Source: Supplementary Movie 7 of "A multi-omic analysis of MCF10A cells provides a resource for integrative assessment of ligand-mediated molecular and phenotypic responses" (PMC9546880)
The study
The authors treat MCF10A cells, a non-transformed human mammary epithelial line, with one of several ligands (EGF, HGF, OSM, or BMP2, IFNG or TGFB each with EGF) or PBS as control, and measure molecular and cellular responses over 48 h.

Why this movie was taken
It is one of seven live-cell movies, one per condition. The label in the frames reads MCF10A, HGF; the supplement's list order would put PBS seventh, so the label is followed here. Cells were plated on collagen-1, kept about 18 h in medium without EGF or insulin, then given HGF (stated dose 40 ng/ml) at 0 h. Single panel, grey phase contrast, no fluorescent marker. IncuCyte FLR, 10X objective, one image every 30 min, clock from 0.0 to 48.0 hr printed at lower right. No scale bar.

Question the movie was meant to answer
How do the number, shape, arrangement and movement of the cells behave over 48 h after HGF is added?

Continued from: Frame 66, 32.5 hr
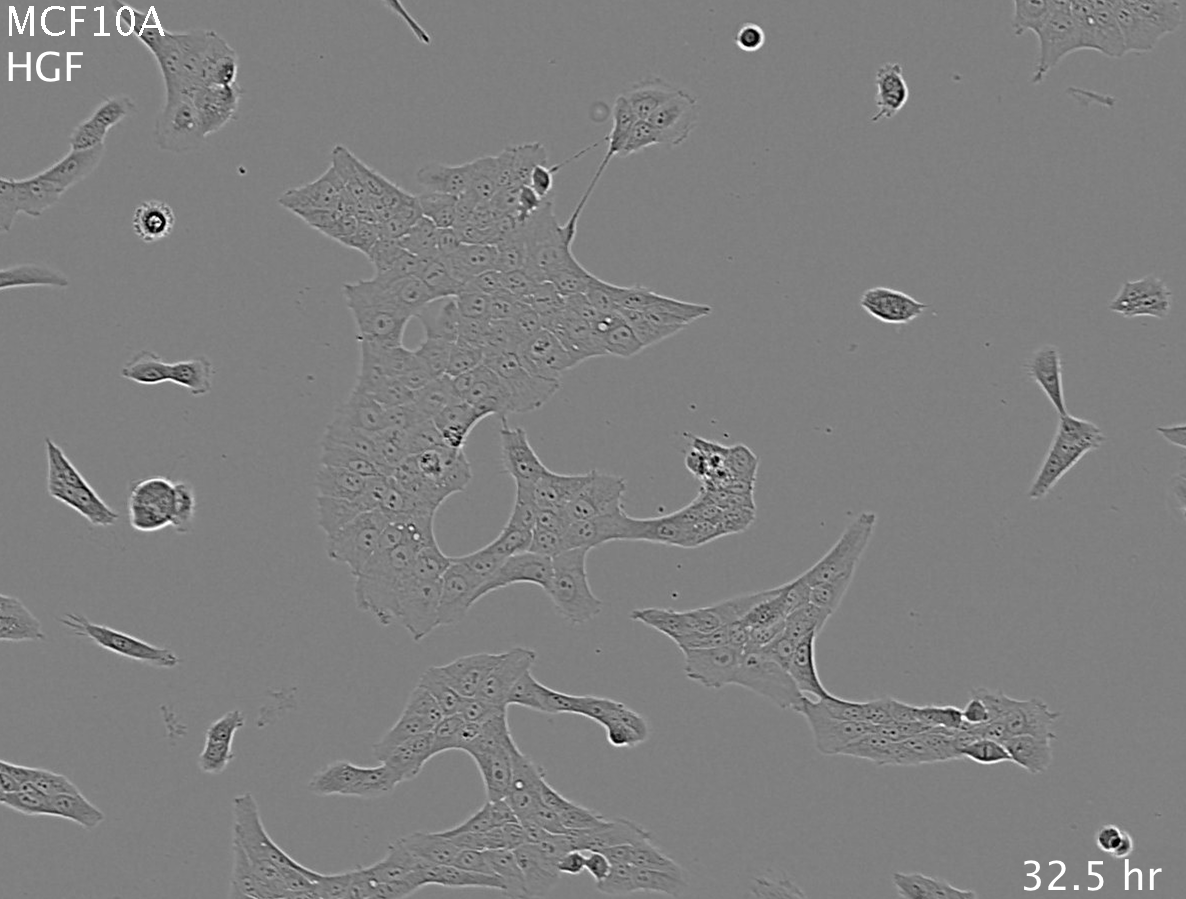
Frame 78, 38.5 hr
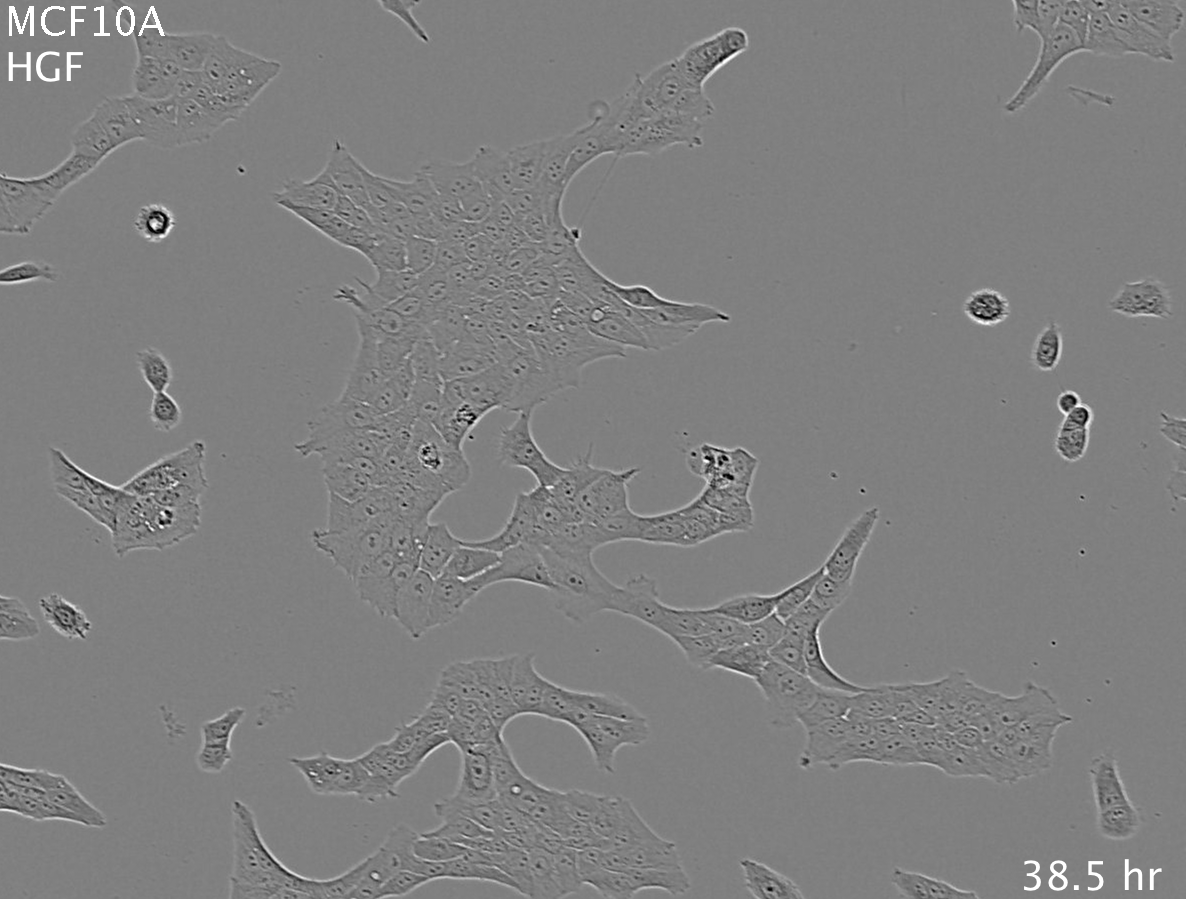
The MCF10A cells have joined several colonies into one network, while divisions keep packing its sheets more densely. The large island regains its upper lobe by 35.5 hr and touches the triangular colony about then. A lone cell meets the round cell near the top, and by 37.5 hr that cluster has joined the lobe. The small hole in the island also seals. Protrusion under HGF plus E-cadherin capture would explain this, rather than scattering.

Divisions come in small local groups: several pairs round in the island, arch and right-hand group at 33.5 hr, and again in the arch and right-hand group at 37.5 hr, flattening by 38.5 hr. Similar groups appeared at 31.0 to 31.5 hr, so these do not stand out as a second wave. Between them visible divisions are now fewer than during the earlier burst, despite many more cells, although round cells are harder to see in crowded sheets.

The vesicle-rich sphere becomes two lobes at 33.5 hr, then spreads and joins its neighbour, which excludes early death and favours mitosis. Tension persists: gaps open between cells beside the island's cavity, and the right-hand spindle pair parts by 38.5 hr.

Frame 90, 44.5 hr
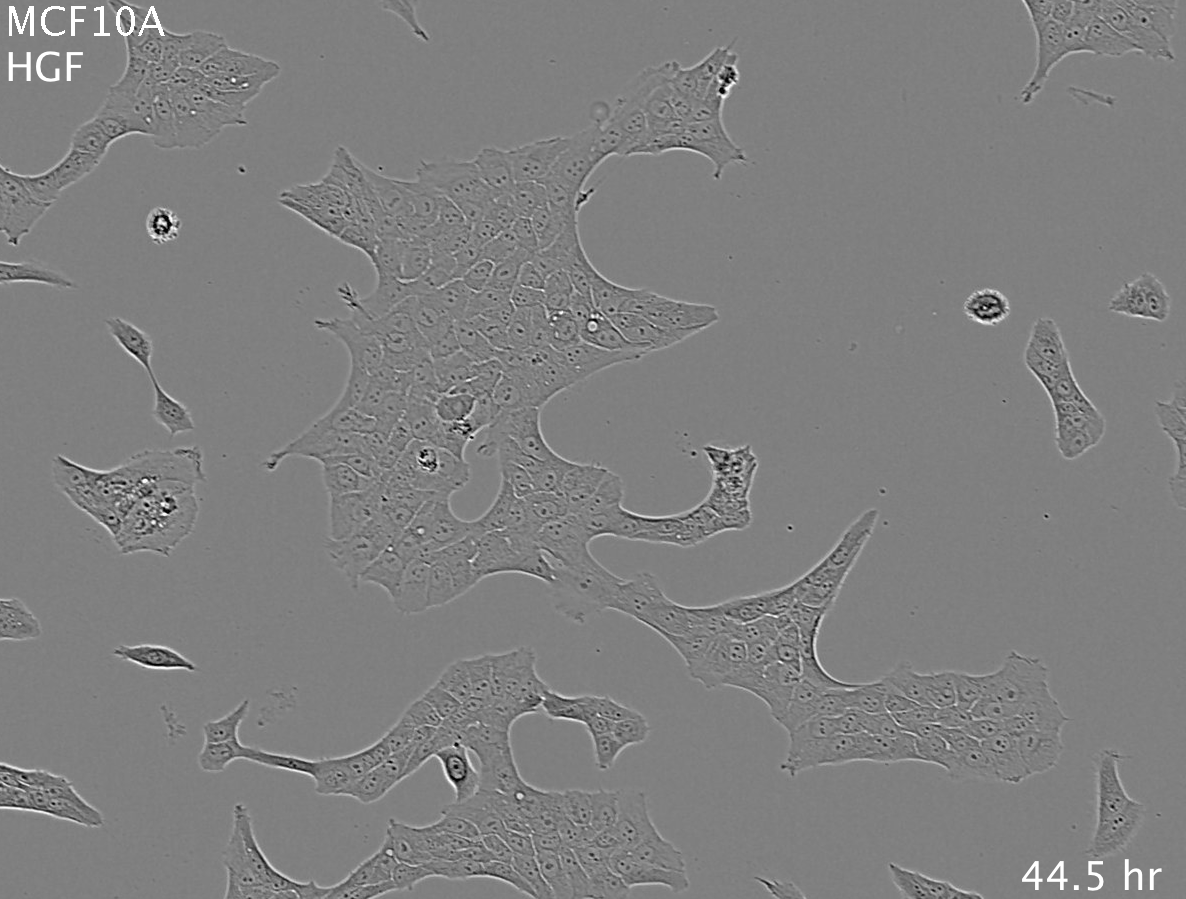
Division now both fills the MCF10A sheets and supplies cells that rebuild links between colonies. At the arch's left tip, two round sisters appear by 42.5 hr; an hour later that tip extends a long spindle, which reaches the neighbouring pair by 44.5 hr. At right, a lone oval rounds by 39.5 hr, is two round sisters at 40.0 hr and has re-adhered to the cells below by 42.0 hr, forming one short colony. This extends the pattern of protrusion under HGF followed by probable E-cadherin capture.

Round cells on the large island's left and lower margins at 40.5 hr flatten within an hour. Clefts beside its cavity close and the cavity shrinks, so the sheet repairs local tears. A large round cell there at 44.5 hr is probably entering mitosis.

Two isolated cells stay round for all six hours without daughters, so poor adhesion or death fits better than normal mitosis. The arch's right arm pinches where sisters round at 42.5 hr, is smooth again by 43.5 hr, and narrows once more beside another dark, compact cell at 44.5 hr, so cell rounding as well as traction probably thins it.

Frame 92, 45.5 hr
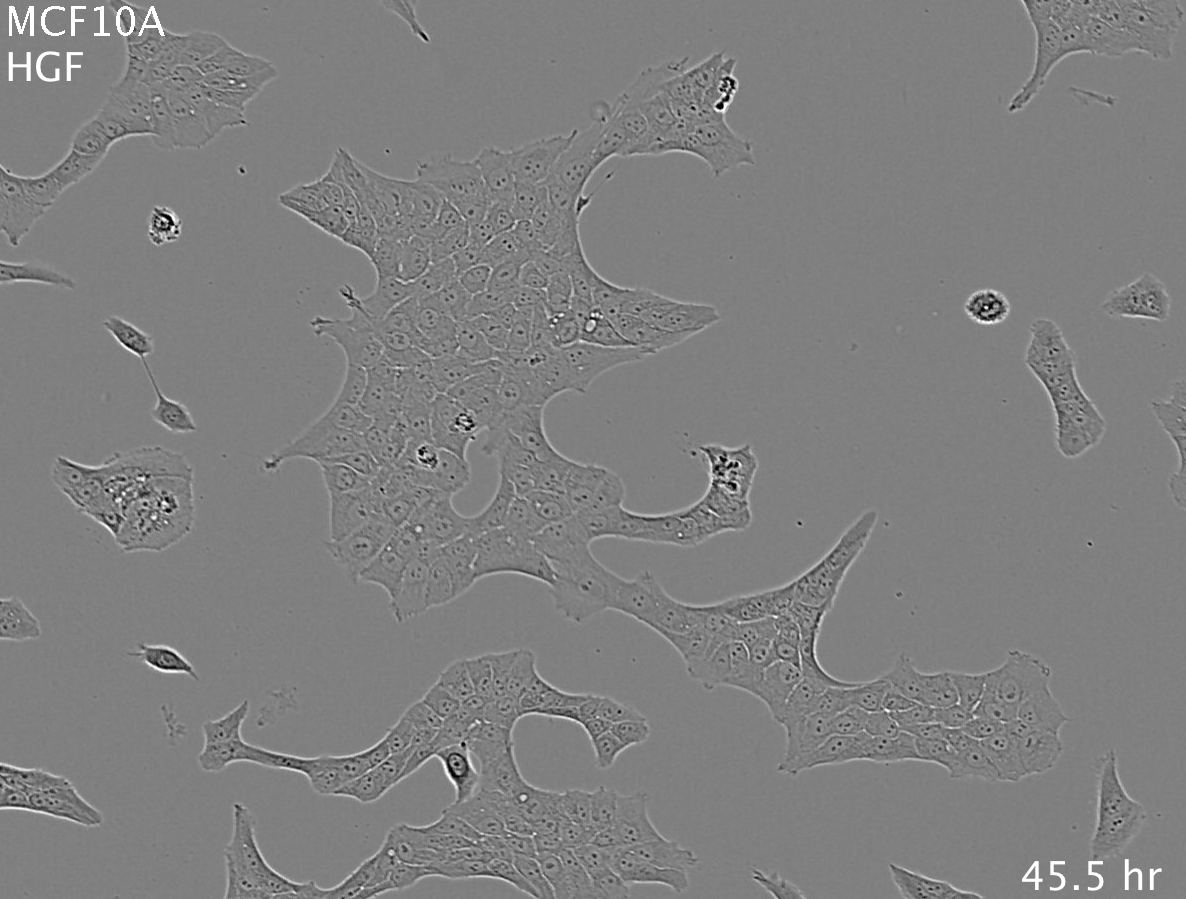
The MCF10A network holds together over this hour while its links are retensioned and rebuilt. The arch's right arm does not break at its narrow neck: by 45.0 hr its edges are smoother and the link is broader, so neighbouring cells probably spread back into it. The arch's left-tip link also persists.

Beside the cavity, the large round cell flattens into the sheet by 45.0 hr. No clear sister pair is resolved, so a division between frames is plausible but unproven. The granular bodies nearby persist without breaching the sheet and may be dying cells or their remnants.

Left of the large island, the paired cells become more compact as their junction thins to an unbroken thread, showing contraction against adhesion. The lone spindle below shortens and sends out fine processes. The two long-rounded cells still show no daughters, reinforcing poor adhesion or death.

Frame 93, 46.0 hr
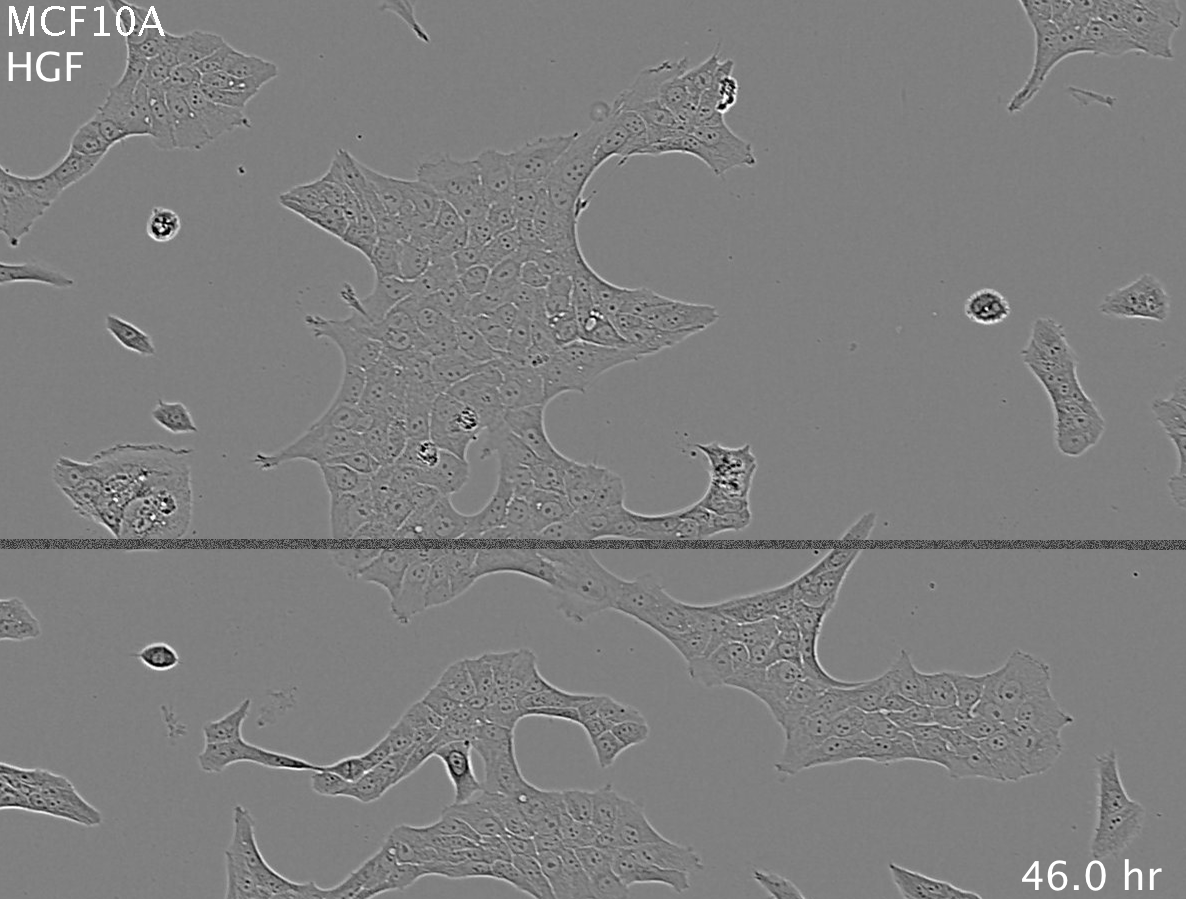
The left-hand MCF10A pair finally separates: its thread is gone by 46.0 hr, its remnants apparently drawn into the two cells. Both bodies stay almost exactly where they were, so each was probably anchored by its own integrin adhesions and the thread carried little load by the end. No new sheet of lamella has formed where it attached.

The arch's left-tip link thins to a dark, narrow strand just as a cell at its base rounds up. That cell shows a single dark bar across its middle, probably chromosomes lined up at metaphase, so mitotic rounding has probably taken a cell's width of support out of the link. The strand still appears continuous, so its remaining junction is holding under traction.

The lone spindle below the separated pair shortens further into a bright-edged lens with short processes, which fits either Rho–myosin contraction with loss of grip or early mitotic rounding. At the large island's left margin, one pointed cell advances slightly and splays its tip into small fingers, suggesting actin-driven probing while its neighbours hold it in the sheet. The horizontal band is an imaging fault, not a tear, and the network otherwise stays cohesive.

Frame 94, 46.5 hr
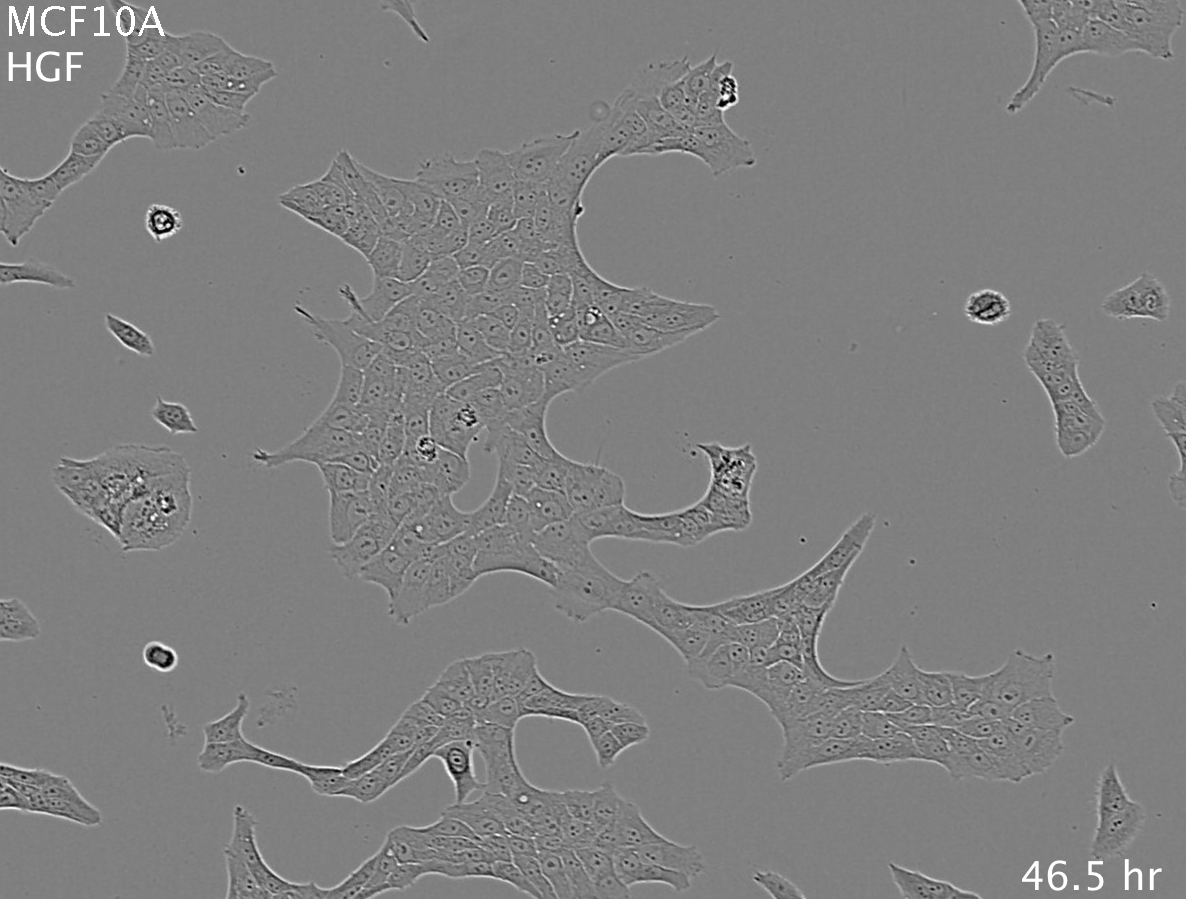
The lone MCF10A spindle at lower left finishes rounding: its short processes are gone, and it is now a compact, bright-rimmed body with a slight waist and darker material at its two ends. Having shortened over about an hour and a half, it is probably in mitosis and starting to divide, with Rho–myosin tension in the cortex rounding the cell as its integrin adhesions loosen. Plain contraction with loss of grip is less likely but is not excluded until two daughters appear.

The dividing cell at the base of the arch's left-tip link has already flattened back into the sheet, so its mitosis was probably completed within the half hour, though the daughters are not clearly resolved. The strand beside it is still dark and narrow but holds.

At the large island's left margin, the pointed cell draws its splayed fingers into one thin, longer process reaching onto bare collagen. Its body stays in the sheet, so actin-driven probing continues without scattering.

Elsewhere little changes. The cavity keeps its size, the granular bodies beside it persist without opening the sheet, and the two long-rounded cells still give no daughters.

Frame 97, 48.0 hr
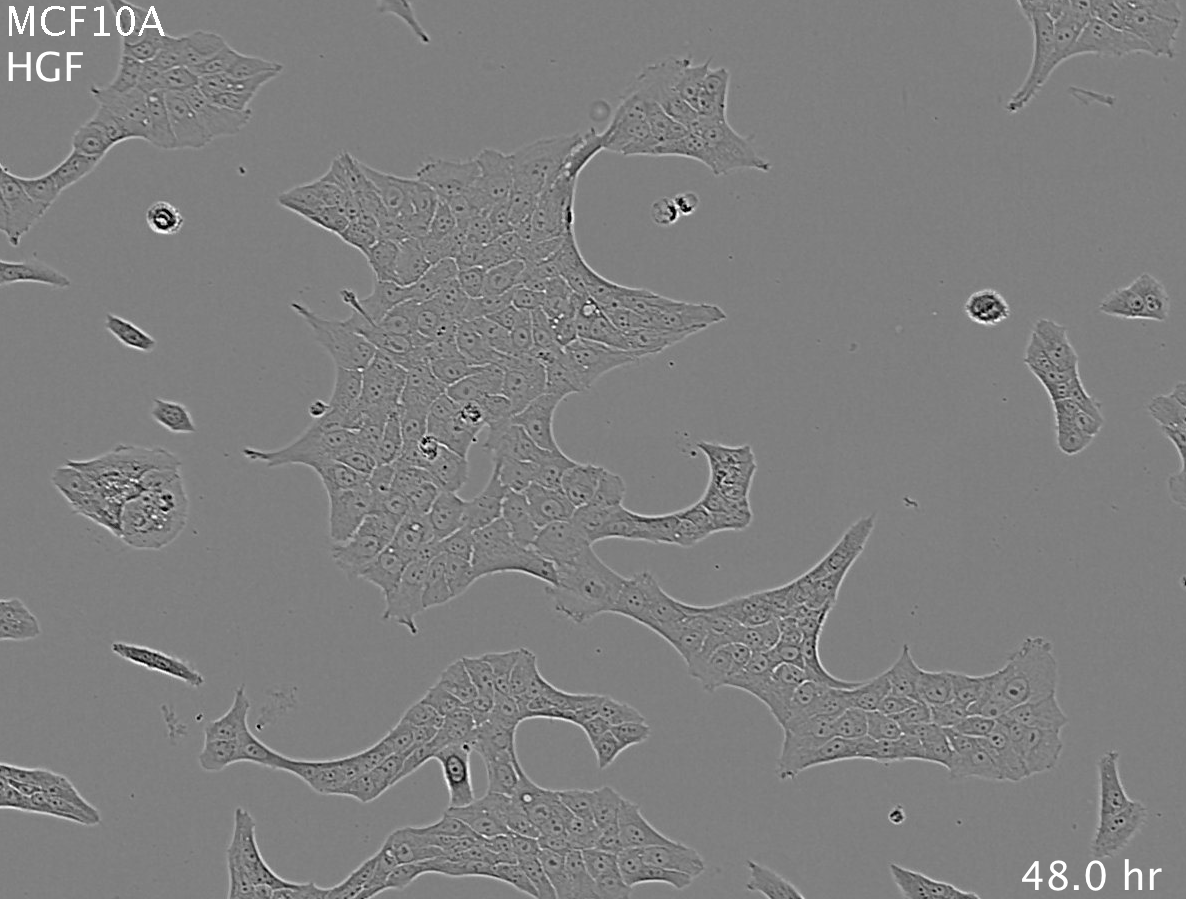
The lone MCF10A cell at lower left was in mitosis: it is a two-lobed body with a clear division line by 47.0 hr, and half an hour later a long spindle, probably both daughters re-adhering end to end. This settles the earlier choice between mitosis and simple contraction.

The arch's left-tip strand is broad and smooth-edged by 47.0 hr and stays so, as the cells that divided at its base and their neighbours probably spread back into it. By contrast, the large island's neck to its upper lobe narrows to dark strands by 48.0 hr, apparently still joined under traction. The granular body on that lobe vanishes at 48.0 hr as two round bodies appear on nearby collagen, probably the same dying material shed without opening the sheet.

The two long-rounded cells still have no daughters. Over 48 h under HGF, cells multiplied, migrated and built cohesive, branching sheets, without general scattering, and the ground they cover rose about threefold, from 13% to roughly 40% of the field. In the PBS movie, starved cells divide mainly in the first 16 h, then stay sparse and nearly in place, with cell fragments accumulating. The sustained growth and sheet building here are therefore likely to depend on HGF.

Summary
MCF10A cells balance integrin grip and actin-driven protrusion against myosin tension and probably E-cadherin junctions. Starved of EGF and insulin, they begin as small, mostly still clusters, although divisions by 1.5 hr show the cycle was not fully stopped. From about 2.5 hr cells spread, extend lamellae and crawl, as expected of MET–Rac signalling. By 9.5–15 hr colonies capture neighbours while weak tethers snap. Divisions peak between about 16 and 21.5 hr, when the large island tears (18.0 hr) and then begins to close; G1 cells re-entering the cycle through MET–ERK would fit this delay. Divisions continue in smaller local groups and become less frequent after about 34 hr as the sheets pack, though crowding also makes round cells harder to see. By 38.5 hr the large island, compact group and triangular colony form one network. By 48.0 hr its cells are more numerous and densely packed, with smooth concave edges under probable tension. A few cells die or stay rounded. The signalling and junction roles are inferred, since nothing was labelled.

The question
Cell number rises several-fold by eye, and visible divisions account for much of this; some cells also enter from outside the field. The area covered by cells rises about threefold, from 13% to roughly 40% of the field. Shape shifts from compact or spindle forms to flat, polygonal cells in sheets, with spindles at tips and bridges. Arrangement goes from scattered clusters (0.0 hr) to a branching, cohesive network (38.5, 48.0 hr). Cells migrate, detach and rejoin, most obviously from 2.5 to 23.5 hr, without general scattering. The companion PBS movie helps separate HGF's share. Its starved cells also divide early, mainly up to about 16 hr, so the first divisions here are not specific to HGF. After that they divide rarely, hardly move and stay sparse, with cell fragments accumulating. The burst after 16 hr, the spreading and the colony building are therefore likely HGF effects, although this rests on one sparser PBS field without full cell tracks.

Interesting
1. Newly rounded cells appear more than twice as often at 16–20 hr as in the four hours before, and the PBS movie has no matching wave. HGF may have released cells that starvation had gathered in G1. In starved MCF10A cells given EGF and insulin, dividing cells show higher ERK and Akt activity from about 8.5 to 40 h (PMC9613772), so a similar signal through MET is plausible. No clear second wave follows: local groups divide together at 31.0–31.5, 33.5 and 37.5 hr. Confidence is moderate for HGF dependence and low for G1 release. A FUCCI cell-cycle reporter with HGF, PBS or a MET inhibitor would test it.

2. Links and sheets give way where cells round for division: the branched colony's bridge (17.0 hr), the large island (18.0 hr), the bottom cluster near two sister pairs (18.0–19.5 hr), the arch's right leg (31.5 hr) and, without breaking, the arch's left-tip strand (46.0 hr). Respreading cells then often repair them. Mitotic loosening of matrix grip may let neighbours' traction open thin places. Confidence is moderate for the association and low for the cause, because many tethers also snap with no rounded cell nearby. Traction-force imaging with labelled nuclei, with and without mitotic block, would test it.

3. Some lone cells remain rounded for hours and still divide: one near the top at 9.0 hr, one at lower left at 26.5 hr and one left of the island at 31.5 hr, each turning into a smooth sphere only shortly before. Two others gave no daughters through 48.0 hr. Poor spreading therefore does not fully block the cycle, whereas the others may be quiescent or dying. Confidence is moderate for the first and low for the fates. A cycle reporter plus a caspase dye would separate them.

